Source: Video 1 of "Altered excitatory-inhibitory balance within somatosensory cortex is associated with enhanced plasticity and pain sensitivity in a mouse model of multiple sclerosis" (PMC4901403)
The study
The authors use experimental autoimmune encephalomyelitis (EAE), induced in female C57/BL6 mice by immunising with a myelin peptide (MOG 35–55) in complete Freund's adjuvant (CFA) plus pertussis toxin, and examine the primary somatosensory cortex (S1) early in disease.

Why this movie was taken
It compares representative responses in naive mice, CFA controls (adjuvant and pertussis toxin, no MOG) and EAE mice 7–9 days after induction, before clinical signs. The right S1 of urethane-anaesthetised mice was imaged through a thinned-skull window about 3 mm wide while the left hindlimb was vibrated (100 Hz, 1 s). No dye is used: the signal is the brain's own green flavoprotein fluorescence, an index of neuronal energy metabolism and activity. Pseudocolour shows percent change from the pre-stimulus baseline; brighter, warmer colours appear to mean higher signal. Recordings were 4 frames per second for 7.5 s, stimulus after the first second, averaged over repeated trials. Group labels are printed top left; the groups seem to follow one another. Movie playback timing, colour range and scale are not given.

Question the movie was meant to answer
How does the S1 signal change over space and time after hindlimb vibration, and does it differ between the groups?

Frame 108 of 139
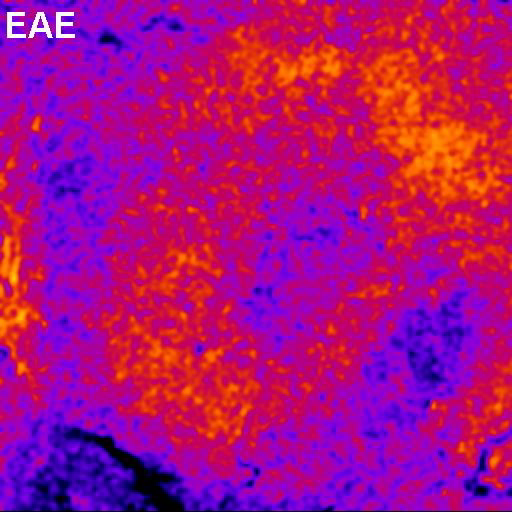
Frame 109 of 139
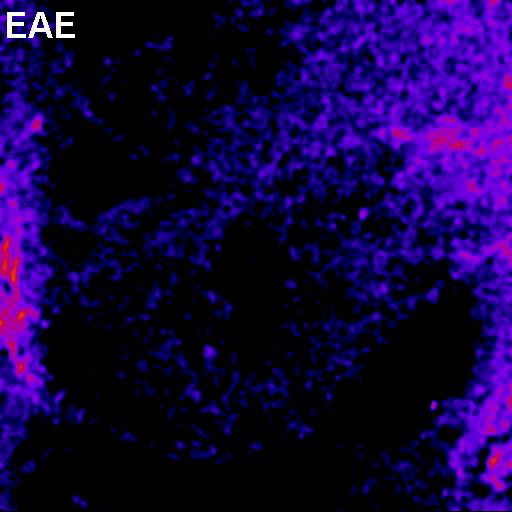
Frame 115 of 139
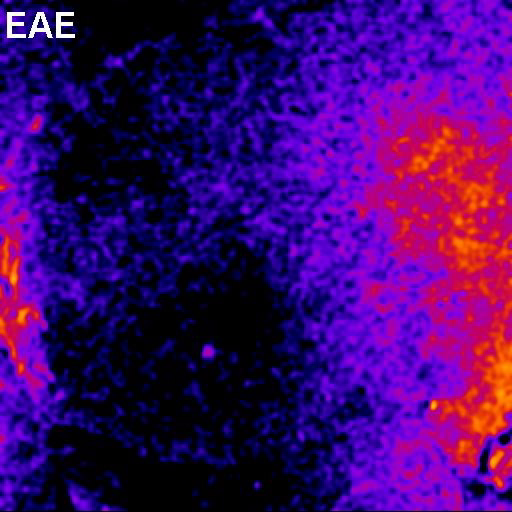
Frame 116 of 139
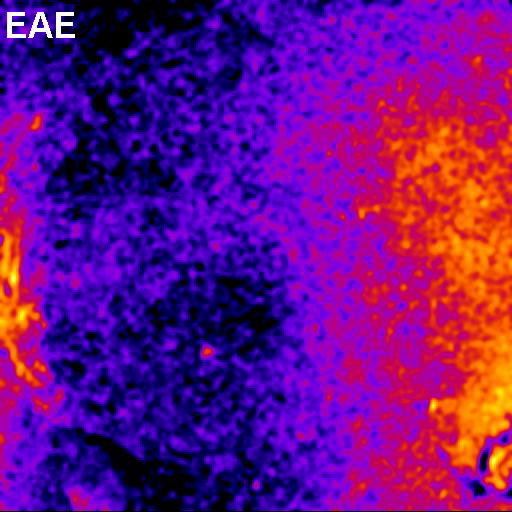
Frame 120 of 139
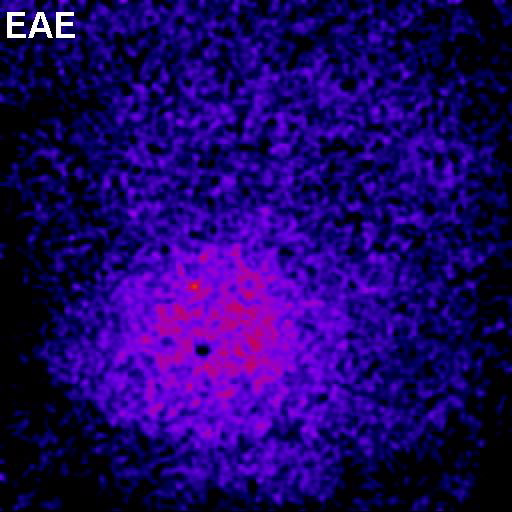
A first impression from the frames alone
Part of the EAE surround activates, drops out, then lights again while the focus is still fading. Seen: this side is active at 99 and 123, loses signal by 103, is dark in patches at 127 while the focus is still bright, then at 107-108 and 131 becomes as bright as or brighter than the former focus. The upper end of the arc overlaps the distant patch and may simply have persisted, so the real re-brightening is in the outer part. Inference: a delayed second activation through horizontal or callosal-thalamic loops in poorly inhibited cortex, or rapid local clearing of blood that had been shading tissue that stayed oxidised. A window-wide upswing may add to it but does not alone explain why this area overtakes the focus.

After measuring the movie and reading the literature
Side cortex re-brightens late; cause not shown
In one sick mouse, cortex beside the main response dims and then brightens past it, but about half of that rise also appears at the picture's edge and similar late rises occur in a control and a treated mouse, so a blood or light effect is more likely than a second wave of nerve activity, though neither was tested.

What cannot be tested comes first: these averaged, single-wavelength recordings contain no blood channel, single trials or spikes, so the cause of the late brightening stays open.

The sequence itself is real in the main EAE clip. After hindlimb vibration, tissue right of the focus falls from 0.217 to 0.079 % and returns to 0.245 % at 4.25 s; at frame 108 it stands at 0.241 against 0.140 in the focus (Fig. 1 colour scale). Two corrections apply. The later showing is the same recording, not a repeat. And the darkest patch does not overtake the focus, regaining only 0.059 %.

Applied to all seven clips with the same regions, a late side rise of at least 0.10 % ending above the focus occurs in 3 of 7: EAE, a CFA control and phenelzine-treated EAE. Untreated EAE at onset shows only 0.036. It is therefore not specific to EAE, on one animal per clip. In two of the three, CFA and treated EAE, the outermost edge rises as much as the side. In CFA every corner and edge joins in, as a light change or a global blood change would produce.

The main EAE animal counts against a purely window-wide account. Its right edge rises 0.093 while the side rises 0.165, leaving 0.072; the left edge gains only 0.017, and the rise peaks inside the border. Scaling by the right edge predicts the rebound well (0.168 against 0.161), but distant edges and corners predict only 0.107, and the right edge may itself be responsive cortex. The same right-sided rise recurs at 5.5-6.25 s (r=0.84) while the focus is near the display floor.

I infer that changing blood absorption or light, uneven across the window, is the likeliest source: blood is known to pull this signal below baseline within two seconds in mouse cortex. A second neuronal activation remains possible, but only 1 of 7 clips has a side rise clearly exceeding its edge.

The paper treats dark surrounds as inhibition and measures only their minimum. Its Fig. 1 montage ends at 3.5 s, before the rebound, and its traces cover only the response map. Fig. 3a shows late field brightening in treated EAE without an explanation in the legend returned. I found no description of the rebound there or in the literature searched. What is left is a caution: late frames should not be read as cortical spread until single trials with a reflectance channel separate blood from metabolism.

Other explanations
1) Mainly local clearing of blood over tissue that stays oxidised (about 20%; the reader's second option, overlapping with the best reading). For: local remainder; dark patches follow the peak; vessel contrast changes; blood is known to pull the signal below baseline by 2 s. Against: no haemoglobin channel; recurs at 5.5-6.25 s.
2) Delayed neuronal second activation (about 10%). For: the main EAE remainder, peaked inside the border. Against: 2 of the 3 clips with the rise have no clear excess over the edge; one is a CFA control; untreated EAE at onset shows only 0.036. Needed: spikes or calcium, not available.
3) End of GABAergic surround inhibition (about 8%). For: the paper reads dark surrounds this way. Against: release alone should return toward zero, not to 0.25-0.30 while the focus is lower.
4) Camera half-frame step, playback or colour error (about 2%). The EAE step at x=256 is zero to -0.028.

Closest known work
Nearest opened: PMC5759369 (passages). Same: stimulus-evoked mouse flavoprotein signal falls below baseline by 2 s unless corrected for blood flow. Differs: whisker stimulation, no surround rebound, no EAE. Left as new: only an uncorrected late side rise past the focus, in 3 of 7 clips. PMC4901403 (source, passages and figures opened): same recordings and dark surround; no account of the rebound. PMC3882276 (passages): argues that flavoprotein imaging reduces vessel artefacts, no advantage over intrinsic imaging in non-craniotomised mice; no rebound in those passages. PMC4748280 (search opening only): inverted optical responses can accompany inhibition or excitation, cat visual cortex. Seven searches found no delayed surround activation in EAE.

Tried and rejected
Frames 123-132 as a replicate: rejected, identical frames. EAE specificity: rejected, CFA and EAE-PLZ also show it. Camera half-frame step: rejected for EAE. My first claim that the EAE rebound is mostly a window-wide swing: narrowed, because only CFA rises at every edge and corner, and EAE keeps 0.072-0.131 after edge subtraction. One fixed-gain common mode: rejected for EAE. Window-mean subtraction alone removes the upper arc's dip, but that mean contains the large focal response and is not a clean control.

